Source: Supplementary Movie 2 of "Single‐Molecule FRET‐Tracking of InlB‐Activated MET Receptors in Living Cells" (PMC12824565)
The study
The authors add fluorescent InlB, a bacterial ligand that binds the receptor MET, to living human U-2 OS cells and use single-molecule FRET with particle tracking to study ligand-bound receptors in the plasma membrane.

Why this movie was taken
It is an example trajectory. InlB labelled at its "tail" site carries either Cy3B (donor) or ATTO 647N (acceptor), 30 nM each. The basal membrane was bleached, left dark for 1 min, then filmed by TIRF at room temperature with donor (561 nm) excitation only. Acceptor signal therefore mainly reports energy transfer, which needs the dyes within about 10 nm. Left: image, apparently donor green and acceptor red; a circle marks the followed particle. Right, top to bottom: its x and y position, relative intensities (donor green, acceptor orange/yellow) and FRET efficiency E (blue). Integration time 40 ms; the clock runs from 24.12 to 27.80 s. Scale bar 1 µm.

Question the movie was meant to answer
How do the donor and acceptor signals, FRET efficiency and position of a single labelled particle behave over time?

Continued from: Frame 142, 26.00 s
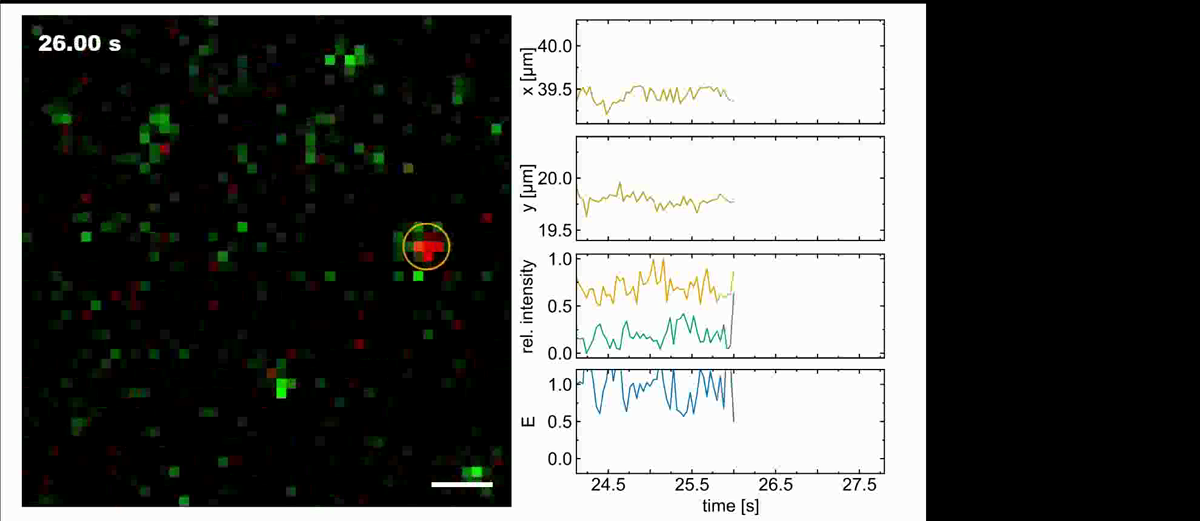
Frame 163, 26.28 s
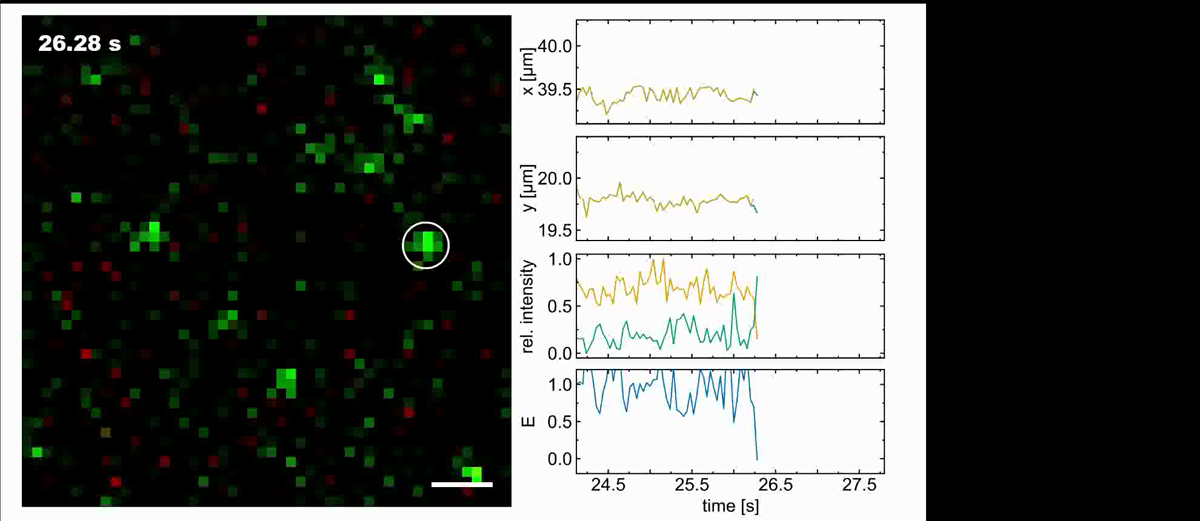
The followed complex abruptly stops transferring energy, yet its Cy3B-labelled ligand stays in place. After ATTO 647N-dominated emission persists through 26.20 s, Cy3B climbs to about 0.8, ATTO 647N collapses from about 0.6 to 0.15, and E falls to about zero by 26.28 s. This large opposing change gives the firmer proof missing so far: Cy3B had been present all along, quenched by transfer to ATTO 647N. The pair was a genuine mixed-dye complex, most likely a 2:2 InlB-MET dimer.

The likeliest cause is ATTO 647N bleaching or entering a dark state, leaving the dimer intact. Separation remains possible: under Cy3B excitation, an ATTO 647N ligand that moved away would be nearly invisible. Cy3B lies within about 0.1 µm of the earlier position, which cannot decide between these.

The Cy3B spike at 26.00 s vanished by the next exposure, so it was no lasting association with a second ligand.

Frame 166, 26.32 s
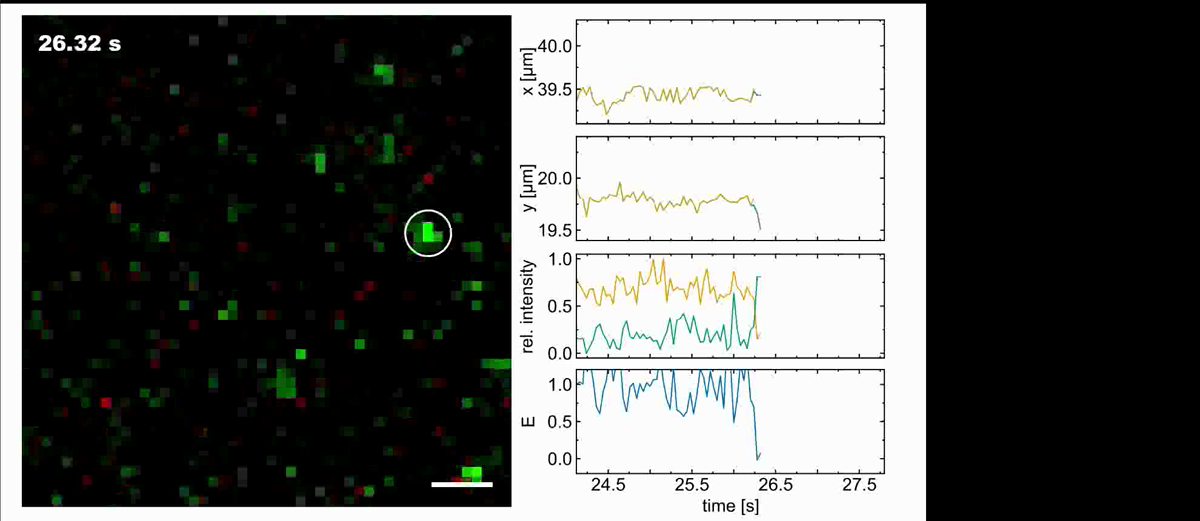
The followed Cy3B ligand stays unquenched: Cy3B emission holds at about 0.8, ATTO 647N remains at only about 0.2, and E is still close to zero. A second exposure at this level separates the loss of transfer from the one-exposure Cy3B spike at 26.00 s. The remaining acceptor signal is probably mostly donor bleed-through and background. The abrupt, complete drop still fits ATTO 647N bleaching or going dark best, with the receptor pair possibly intact.

The ligand has now moved about 0.2-0.3 µm in y since transfer began to fail, reaching its lowest y so far, while x stays nearly flat. That is a larger run than most of its earlier jitter. A receptor released from its partner could move more freely, so this slightly raises the chance of separation. Two steps could equally be ordinary diffusion, and a switch to donor-based localization may add an offset.

The donor-only ligands below the centre and by the scale bar persist.

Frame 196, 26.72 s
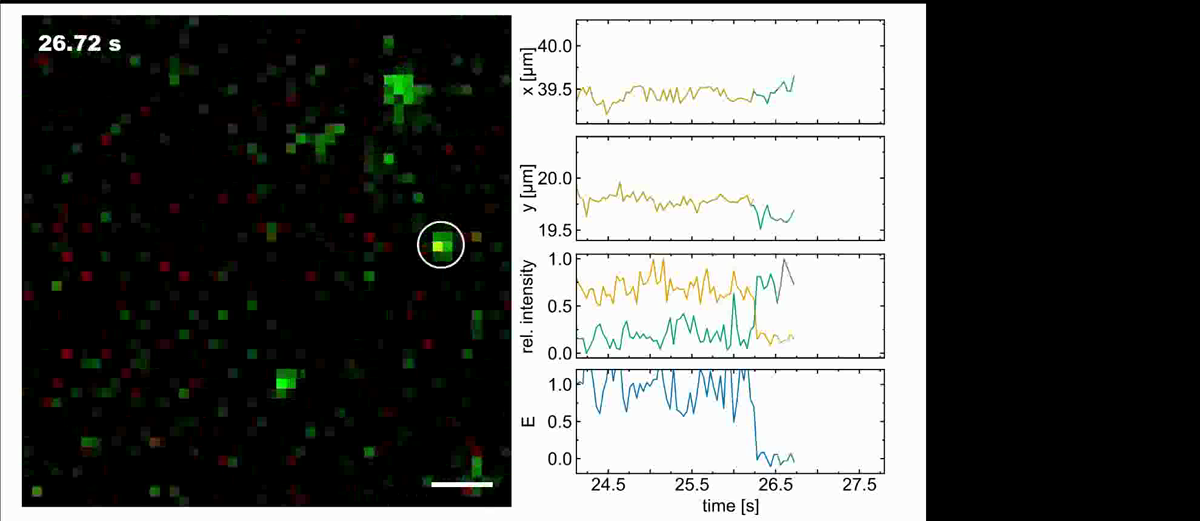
The followed Cy3B ligand remains unquenched, with E within about 0.1 of zero for almost half a second since transfer stopped. Cy3B varies between about 0.5 and 1.0, while ATTO 647N stays near 0.1-0.2. That makes a very brief acceptor blink less likely, leaving bleaching, a longer dark state or partner separation. The mixed-signal pixel in the latest exposure does not show transfer returning, because E is still about zero and bleed-through or noise suffices.

The ligand is still receptor-bound, judging by its slow, continuous path. Its large y drop reversed only in part: y stays near 19.6-19.7 µm, at or just below the range it kept while transferring, and x has climbed to about 39.65 µm, its highest yet. It is beginning to leave its former spot, which could reflect a freed receptor or an intact dimer with a dark acceptor; the track is too short to decide.

A second Cy3B-only particle, first seen at the patch edge at 25.44 s, has wandered about 1.3 µm to a site beyond the followed ligand and is now broad and bright. Its continuous path suggests a mobile membrane-bound ligand. A fixed donor-only ligand on the opposite side of the patch is lost from about 26.40 s, probably by Cy3B bleaching or unbinding. The one below the centre persists, while the one by the scale bar flickers and is now dim.

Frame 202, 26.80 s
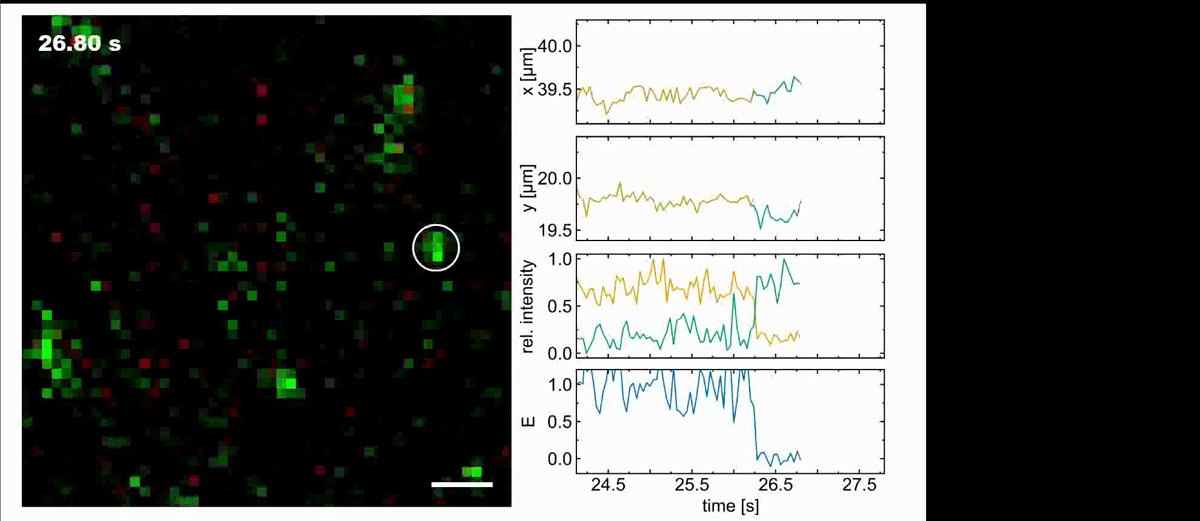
The followed Cy3B ligand remains bound and unquenched: Cy3B holds at about 0.75, ATTO 647N at about 0.15-0.25, and E stays within about 0.1 of zero. The mixed-signal pixel at 26.72 s is gone, supporting noise rather than returning transfer. Acceptor bleaching or a long dark state still explains this most simply, and more than half a second without transfer leaves a brief blink unlikely.

The ligand's y position has climbed back to about 19.75 µm, near its level before transfer stopped. Its x, at about 39.6 µm, remains above the 39.2-39.55 µm it kept while transferring, so it has left its former spot in one direction although y has returned. Motion alone cannot reveal whether its partner remains.

Elsewhere, an elongated Cy3B signal over 1 µm long appears at the patch's left edge without a precursor. It is probably InlB moving quickly near the membrane during one exposure, though several ligands could also produce it. The mobile donor-only particle beyond the followed ligand is drawn out into a streak, as expected if it moves during the exposure. The donor-only ligands below the centre and by the scale bar persist.

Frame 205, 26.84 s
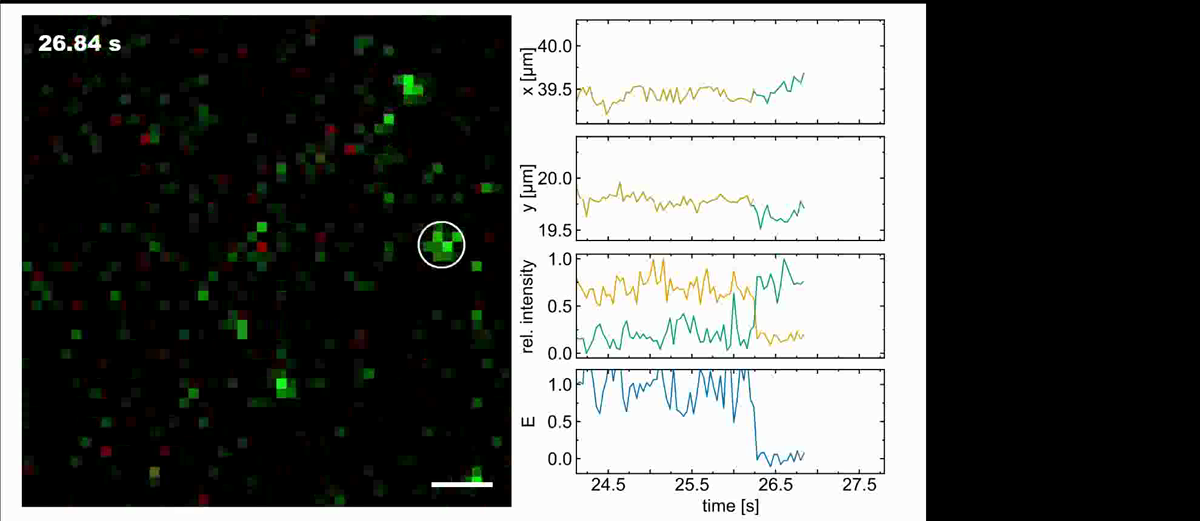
The followed Cy3B ligand stays unquenched and bound, with Cy3B near 0.75, ATTO 647N near 0.2 and E still within about 0.1 of zero, so acceptor bleaching or a long dark state remains the simplest reading. Its x position rises to about 39.7 µm, the highest yet and clearly above the range it kept while transferring energy, although y slips only slightly, to about 19.7 µm. Since transfer stopped it has moved roughly 0.25-0.3 µm in x, continuing the same outward creep. Partner loss could allow this, but so could release of an intact dimer from whatever confined it, and a run this short could still be chance.

The elongated Cy3B signal at the patch's left edge is gone after one exposure, as expected of InlB passing or touching down briefly rather than binding MET stably. The donor-only ligand below the centre persists, and the one by the scale bar remains as a smaller spot. The mobile donor-only particle is compact again and still near its last site.

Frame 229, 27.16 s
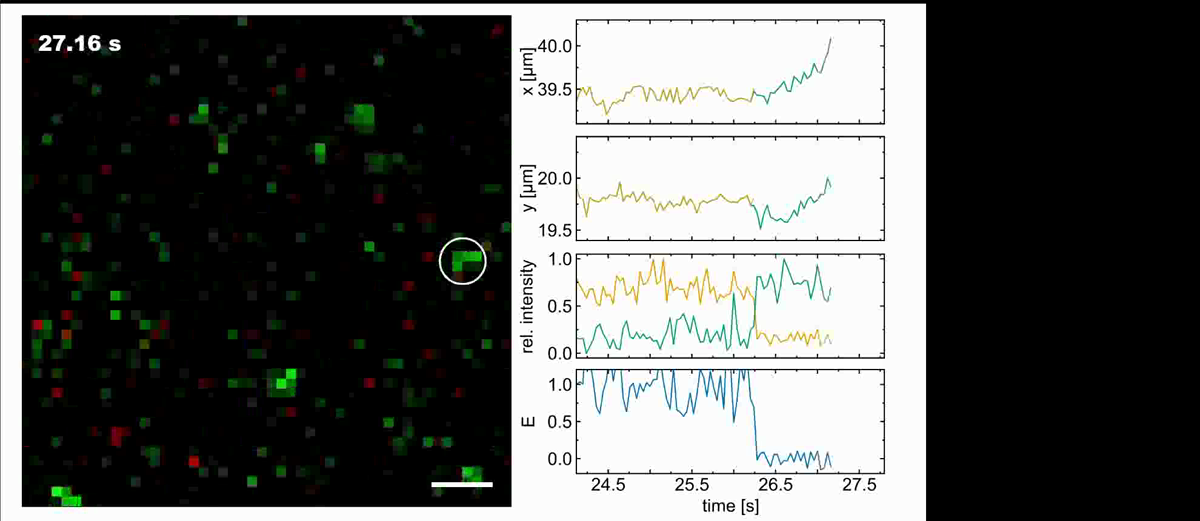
The followed Cy3B ligand now leaves the area where it stayed while transferring energy. E remains within about 0.15 of zero, and ATTO 647N near 0.1-0.25, so transfer has not returned. The particle travels about 0.5 µm over this interval: x creeps up to about 39.8 µm, then jumps to about 40.1 µm by 27.16 s, while y rises to about 20.0 µm before easing. During transfer it stayed within about 0.3 µm for two seconds, so its confinement has been lost.

The timing matters. For about 0.4 s after transfer stopped it moved little more than before; its displacements over 0.16 s grew about threefold only from about 26.7 s. Separation could free the receptor, but would more simply speed it up at once. An intact dimer with a bleached acceptor, later released from a confining site, would move in the same way. The newest Cy3B spot is elongated, through motion or a neighbouring emitter, so the final jump is uncertain.

Another bright Cy3B-only particle appears at the patch's lower-left edge from 27.04 s and persists, so it is probably a receptor-bound ligand that diffused in or landed. The mobile donor-only particle beyond the followed ligand is lost after 27.04 s, through bleaching or departure; a dimmer donor signal under 1 µm away could be the same ligand. The donor-only ligands below the centre and by the scale bar remain.

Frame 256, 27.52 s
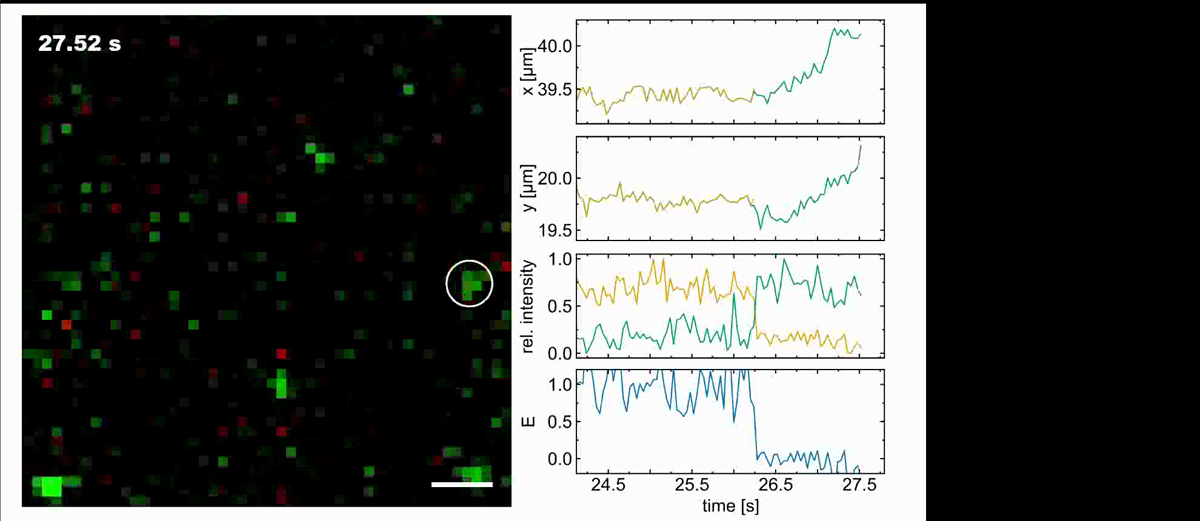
The followed Cy3B ligand remains receptor-bound and has settled in a new stretch of membrane. The jump I called uncertain at 27.16 s was real: x reaches about 40.2 µm and then holds near 40.1-40.2 µm for roughly 0.3 s, while y creeps from about 19.9 to 20.1 µm before stepping to about 20.3 µm in the last exposure. This run, pause and step resembles receptor hopping between small membrane domains, known from other work on actin-bounded membranes, but one short track could do the same by chance.

Transfer has not returned in over a second. E scatters around and below zero, and ATTO 647N sinks to about 0-0.15, so an active acceptor close by is unlikely. Cy3B at about 0.5-0.8 still marks the ligand. The greater mobility keeps separation plausible, but an intact dimer with a bleached acceptor cannot be excluded.

The donor-only ligands below the centre, by the scale bar and at the lower-left edge persist, supporting receptor binding of the last.

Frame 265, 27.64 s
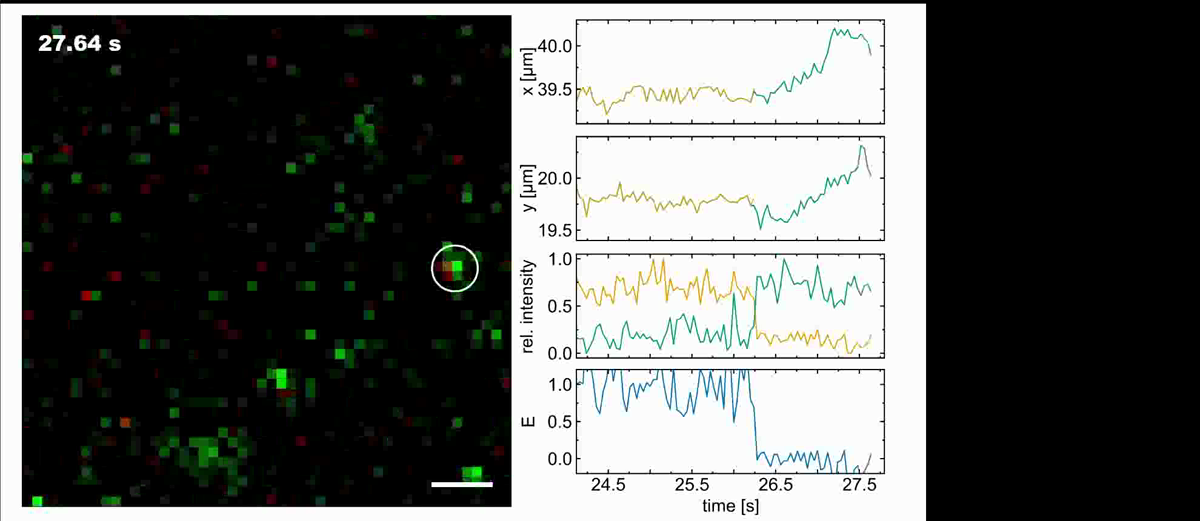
The followed Cy3B ligand doubles back rather than continuing outward. At 27.56 s it is still near y of 20.3 µm, but over the next two exposures y falls to about 20.0 µm and x to about 39.9 µm, a return of roughly 0.35 µm. I read too much into that y step as part of domain hopping, because rapid reversal looks more like ordinary diffusion. The ligand still moves more freely than it did while transferring energy, so partner separation remains plausible but unproven.

ATTO 647N edges up to about 0.2, with a few acceptor pixels beside the donor. Cy3B stays near 0.7 and E only returns to about zero, so this is noise or bleed-through rather than renewed pairing.

A dim, diffuse Cy3B patch over 1 µm wide appears toward the patch's lower edge, probably fast-moving or out-of-focus InlB. The donor-only ligands below the centre and by the scale bar persist; the lower-left one has shrunk to the edge, perhaps leaving view.

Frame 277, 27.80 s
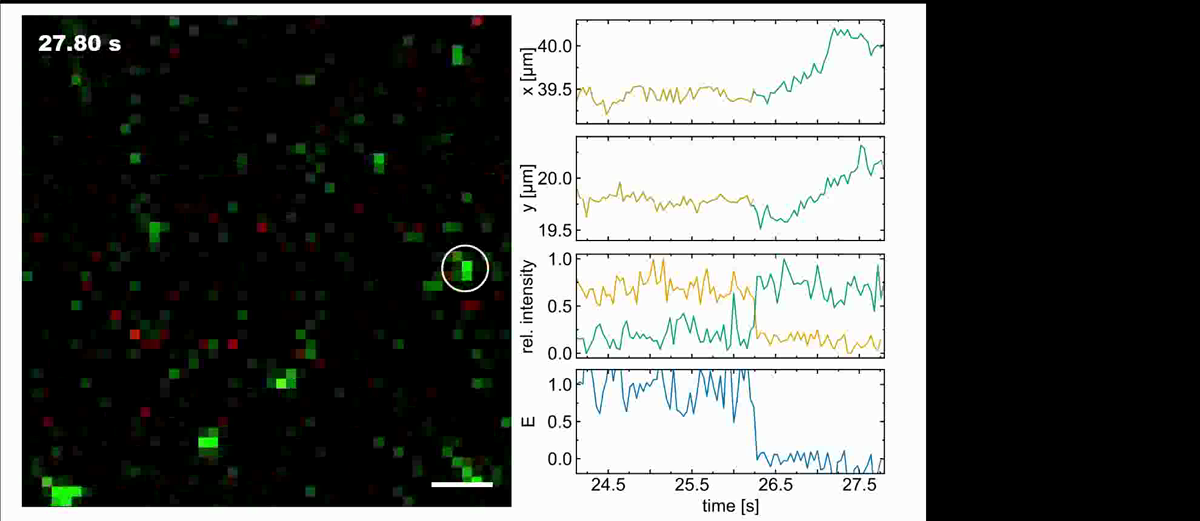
The followed Cy3B ligand ends its track still bound and unquenched, with no return of transfer in about 1.5 s. Cy3B flickers between about 0.45 and 0.95, while ATTO 647N stays at or below about 0.2 and E scatters around and below zero. The acceptor pixels beside it vanish by the next exposure, confirming noise rather than renewed pairing. The ligand drifts back outward only slightly, to x near 40.0 µm and y near 20.15 µm, so its doubling back was part of its wandering.

The track therefore shows about 2 s of confined, high-transfer pairing, a one-step loss of transfer, then much wider movement. While transferring, its mean squared displacement levelled off near 0.01-0.02 µm²; afterwards it reached about 0.5 µm² over 0.8 s, a contrast that unchanged free diffusion does not plausibly produce. The receptor's confinement really was lost, but this need not mean partner loss. Acceptor bleaching with the dimer intact still explains the optical change simply, and donor excitation alone cannot decide.

The diffuse Cy3B patch is gone after one exposure, fitting passing InlB. A compact spot near its site in the last exposure may be a new landing. The lower-left ligand is bright again, so my suggestion that it was leaving was wrong.

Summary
MET is a receptor tyrosine kinase that moves within the plasma membrane. *Listeria* InlB binds its extracellular part, and from other work, two MET and two InlB assemble into a 2:2 complex that promotes kinase activation. When one ligand carries Cy3B and the other ATTO 647N, such a pair transfers energy; tail-tail pairs in living U-2 OS cells averaged E of 0.90 ± 0.05 (PMC11531568).

From 24.12 to about 26.24 s, the followed complex behaves as a mixed-dye pair, most likely a 2:2 dimer. ATTO 647N dominates (about 0.7 against 0.2 for Cy3B), E is mostly between 0.6 and above 1, and the complex stays within about 0.3 µm. Brief E dips, including a low stretch around 25.32-25.44 s, recover. A one-exposure Cy3B spike at 26.00 s also passes.

By 26.28 s, transfer is lost: ATTO 647N falls to about 0.15, Cy3B rises to about 0.8 and E falls to zero. The Cy3B ligand stays unquenched to 27.80 s. About 0.4 s after the loss it begins to move much more widely, gaining about 0.7 µm in x by 27.2 s. Around it, several donor-only ligands stay fixed and at least one other wanders over a micron. The movie shows pairing and its optical end, but neither dimer assembly nor signalling.

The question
The movie answers the descriptive question clearly for this one particle. The 24.12-25.80 s frames show high acceptor, low donor, high E and local movement. Around 26.24-26.28 s, donor and acceptor exchange in opposite directions and E drops to zero, which establishes real energy transfer. The 26.80 and 27.80 s frames show lasting donor emission, E near zero and a shifted position. The cause is only partly answered: abrupt ATTO 647N bleaching with an intact dimer is simplest, but separation remains possible because only the donor was excited. Earlier live-cell traces of this kind were picked partly for a donor rise on acceptor bleaching (PMC11531568), so if the same rule was used here, the ending says little about dimer lifetime. Before the loss, donor and acceptor do not vary oppositely overall, so most E swings are noise or stray donor light rather than distance changes.

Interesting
1. The ligand loses its confinement after transfer ends. Its mean squared displacement over 0.8 s rises from about 0.013 to 0.48 µm², more than unchanged diffusion should give, but the rise lags the transfer loss by about 0.4 s. In two of the paper's three other example movies movement also rises afterwards, about two-fold; in the third it does not. Release of an intact dimer from a confining site or partner loss could explain this. Confidence is high in the mobility change, low in its cause. Alternating donor and acceptor excitation would show whether the acceptor bleached or left; many tracks aligned to the transfer loss would test whether mobility changes.

2. A Cy3B-only particle below the centre stays fixed to within about 0.05 µm from start to end. Two dimmer ones near the followed ligand, and a third until about 26.4 s, also stay put, while another donor-only ligand travels about 1.3 µm from 25.44 to 26.72 s. In HeLa cells at 23 °C, about 23% of InlB-bound MET was immobile and 60% diffused freely (PMC5586345), so held and mobile receptors side by side are plausible. InlB stuck to glass is an alternative, although an antibody fragment blocking InlB binding removed the signal in U-2 OS cells (PMC11531568). Confidence is high in the persistence, moderate in receptor binding. Clathrin or actin markers would show what holds them.

3. E stays near 0.6 for several exposures around 25.32-25.44 s, then recovers. Cy3B doubles while ATTO 647N keeps its usual level, so extra donor light from a nearby ligand fits better than ectodomain flexing, though noise could hide a small acceptor loss. Confidence is low. State analysis across many dimers and rigid FRET controls could test for a distinct conformation.

